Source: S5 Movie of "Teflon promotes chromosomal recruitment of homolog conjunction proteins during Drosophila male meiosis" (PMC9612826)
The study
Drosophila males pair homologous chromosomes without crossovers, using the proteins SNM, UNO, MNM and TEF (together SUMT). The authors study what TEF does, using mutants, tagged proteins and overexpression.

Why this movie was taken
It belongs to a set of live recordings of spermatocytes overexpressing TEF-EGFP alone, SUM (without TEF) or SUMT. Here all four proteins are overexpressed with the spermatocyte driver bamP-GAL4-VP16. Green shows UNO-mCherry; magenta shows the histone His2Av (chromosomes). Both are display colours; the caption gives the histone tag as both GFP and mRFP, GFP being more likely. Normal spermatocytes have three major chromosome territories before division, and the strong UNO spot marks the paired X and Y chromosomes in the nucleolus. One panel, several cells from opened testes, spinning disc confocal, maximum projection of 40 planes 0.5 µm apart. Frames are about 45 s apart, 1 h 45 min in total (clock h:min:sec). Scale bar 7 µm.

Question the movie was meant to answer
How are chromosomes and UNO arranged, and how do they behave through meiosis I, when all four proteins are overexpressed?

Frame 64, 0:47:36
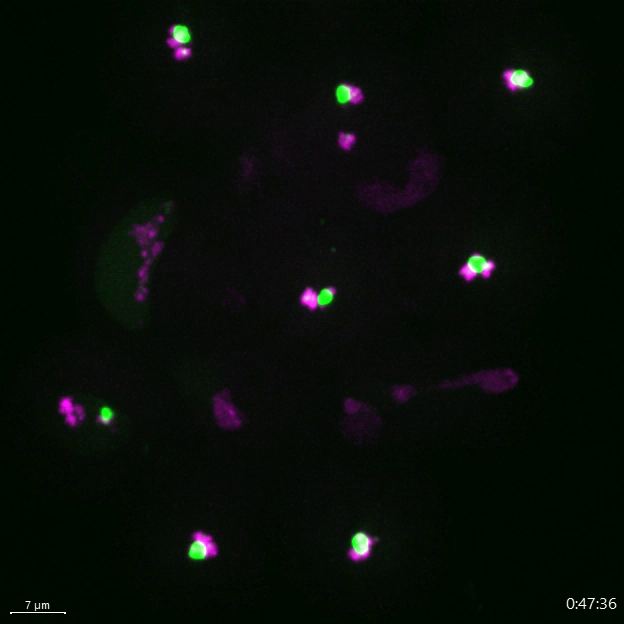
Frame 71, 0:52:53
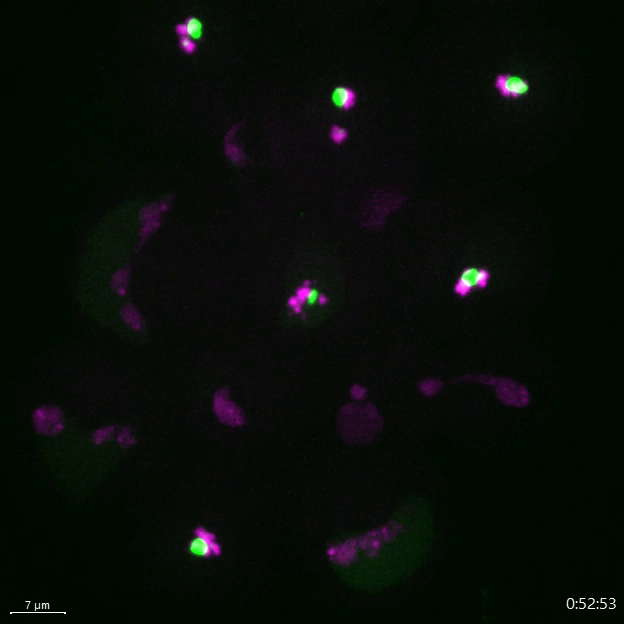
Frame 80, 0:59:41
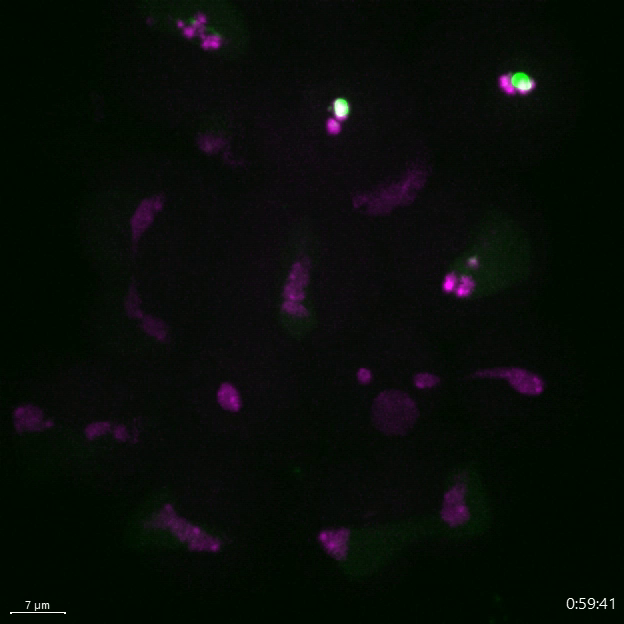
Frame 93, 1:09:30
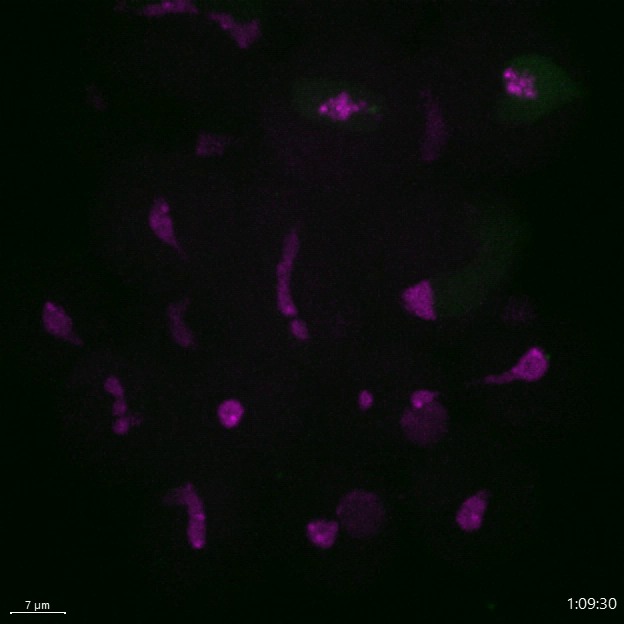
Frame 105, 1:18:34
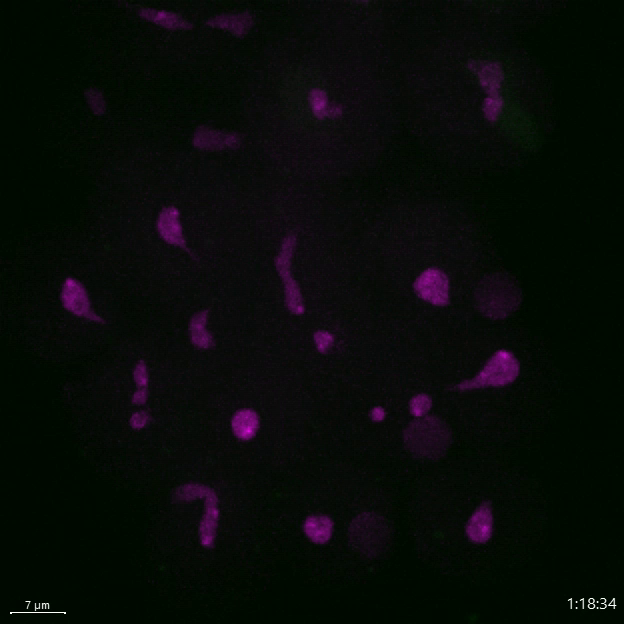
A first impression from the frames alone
Freed UNO stays in a sharply bounded spindle-shaped compartment for minutes before fading. Seen: as the compact UNO body vanishes, a uniform haze fills a lens much smaller than the cell. In the ninth cell it remains visible from about frame 80 to frame 96. The haze fades with no compact body re-forming. Known: membrane layers surround fly spermatocyte spindles. Inference: UNO or a cleavage fragment is soluble but retained, by the membrane or by weak spindle binding, and is then slowly degraded or lost when the compartment opens. Soluble His2Av left the nucleus at envelope breakdown, so retention at anaphase may be selective or the barrier may have re-formed.

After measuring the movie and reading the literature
Freed linker protein stays around the spindle
In all 11 dividing fly sperm-precursor cells of one recording, when the overproduced protein that glues chromosome pairs together dissolved, its fluorescent tag spread through the spindle-shaped zone around the chromosomes and, in the eight cells followed in detail, faded over about ten minutes.

The haze is real, but what holds it was not tested: these movies contain no envelope marker, inert protein, photobleaching or non-cleavable UNO.

In fly spermatocytes a protein assembly holds homologous chromosomes together until anaphase I. Separase then cuts its UNO subunit and the UNO dots disappear. Where the protein goes was not described in the passages I read.

The observation is confirmed in 11 of 11 cells of this one recording. As each UNO body dissolves, a smooth haze fills a bounded lens, 100-115 um2 in three large cells and smaller in five. In the third cell, the one timed, the body is lost and the haze gained within 2-3 min. Six edge profiles show a flat interior falling to cytoplasmic level, over about 1.6 um in the third cell. Contrast halves in 7-11 min in all eight tracked cells. The SUM movie shows a dimmer version in at least 8 cells, so TEF overexpression is not required. The movie without tagged UNO shows no such lens.

What confines it is inferred. If organelles merely excluded soluble protein elsewhere, histone should show a similar lens. At matched distance from chromatin, in five cells, histone is 0.83-1.35 times the outside level, UNO about 10-17 times. This favours selective retention, but histone is not inert, and it is slightly higher inside in 22 of 32 bins and always in the ninth cell. UNO contrast is only about 6-8 in two of the eight tracked cells. A lamin-containing envelope persists around this spindle, so a new barrier need not be assumed. A pre-anaphase excess on the future-lens side is clear in three of six cells, weak in two and reversed in one, so it is only a hint.

How it goes is also inferred. Cytoplasm rises by at most 0.16 units as the haze fades, in six of six cells; by a rough volume estimate, full spilling should add about 0.9-2. Early and late hazes reach the same peak, so bleaching is unlikely to dominate. Degradation, inside the lens or just after escape, fits best; partial leakage is not excluded. That the tag marks a separase-cut C-terminal fragment rests on published work.

Figure 6 skips the haze interval, and I found no mention of it in the text searched. The nearest paper measured the disappearing dots; I did not view its movies. Spindle-zone retention of proteins is a known kind of behaviour (summary only). What may be new is narrow: where overexpressed UNO goes after release, and for how long.

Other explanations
1. Organelle exclusion only. For: histone is slightly higher inside in 22 of 32 bins, always in the ninth cell. Against: at most 1.35x versus about 10-17x for UNO in the same 5 cells. Caveat: histone is not an inert marker. The decisive test (inert protein) is absent. 15%.
2. Weak binding to spindle microtubules or matrix. For: same region, long retention. Against: smooth fill without visible fibres or bright poles. Not excluded; FRAP needed. 35%.
3. Barrier re-formed at anaphase. Against: 5-20 min before anaphase the future-lens side of the body is brighter than its mirror by 1.2-2.4 units in 3 of 6 cells and by about 0.4-1.1 in 2 (one of these only from about 16 min before); in 1 of 6 it is slightly dimmer. Glow from a lopsided body could give the same. 15%.
4. Glow, bleed-through or compression. Against: haze peaks after the body is gone and is not matched in the histone channel. Under 2%.
5. Leakage into the cytoplasm as the main loss. Against: rise at most 0.16 units in 6 cells, 4 of 6 positive from peak. Partial leakage, or escape followed by immediate destruction, fits too. 25%.
6. Overexpression effect only. For: both positive movies overexpress UNO, and SUM is dimmer than SUMT. Normal-level UNO is untested at anaphase here. Cannot tell.

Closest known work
Nearest opened: PMC7529252. UNO-EGFP dots reach background within about nine minutes at anaphase I, dependent on separase and the UNO cleavage site. Same event; it measures dots, and the passages read do not say where released protein goes. Its figures and movies were not viewed, so a haze may be visible there. Left as new: the spindle-shaped zone that released, overexpressed UNO-mCherry fills, its 7-11 min half-decay, and the lack of a detectable cytoplasmic rise.
PMC9767379 (opened): SNM binds UNO C-terminus, TEV cleavage suffices, unassembled SUM apparently degraded; no spindle-zone haze in passages read.
PMC5004606 (opened): lamin B and Nup107 persist on the spindle envelope of these cells; no soluble cargo in passages read.
PMC6261614 (search summary only): cell-cycle proteins co-localise with a spindle matrix in fly mitosis.
PMC11222656 (summary only): soluble tubulin concentrates in the former nuclear volume in worm oocytes.
A fly-cell organelle-exclusion spindle-envelope study is recalled but was not found: a lead only.

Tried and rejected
Total-UNO conservation: impossible (saturation, maximum projection). Radial profiles round the metaphase body: uninformative. First inside/outside histone comparison: about +0.5 to +4 inside in all 8 cells, biased by nearness to chromatin; matching distance reduced but did not abolish it (22 of 32 bins above 1). Side-versus-mirror pre-anaphase test: 3 of 6 clear, 2 weak, 1 against. Nuclear-disc edge at frame 1: failed (merged mask), not used. S1 averaging: a broad green band is present before anaphase too, probably autofluorescence, not counted. Bleaching argument from neighbouring bodies: dropped as weak because they are saturated; replaced by equal peaks of early and late hazes.

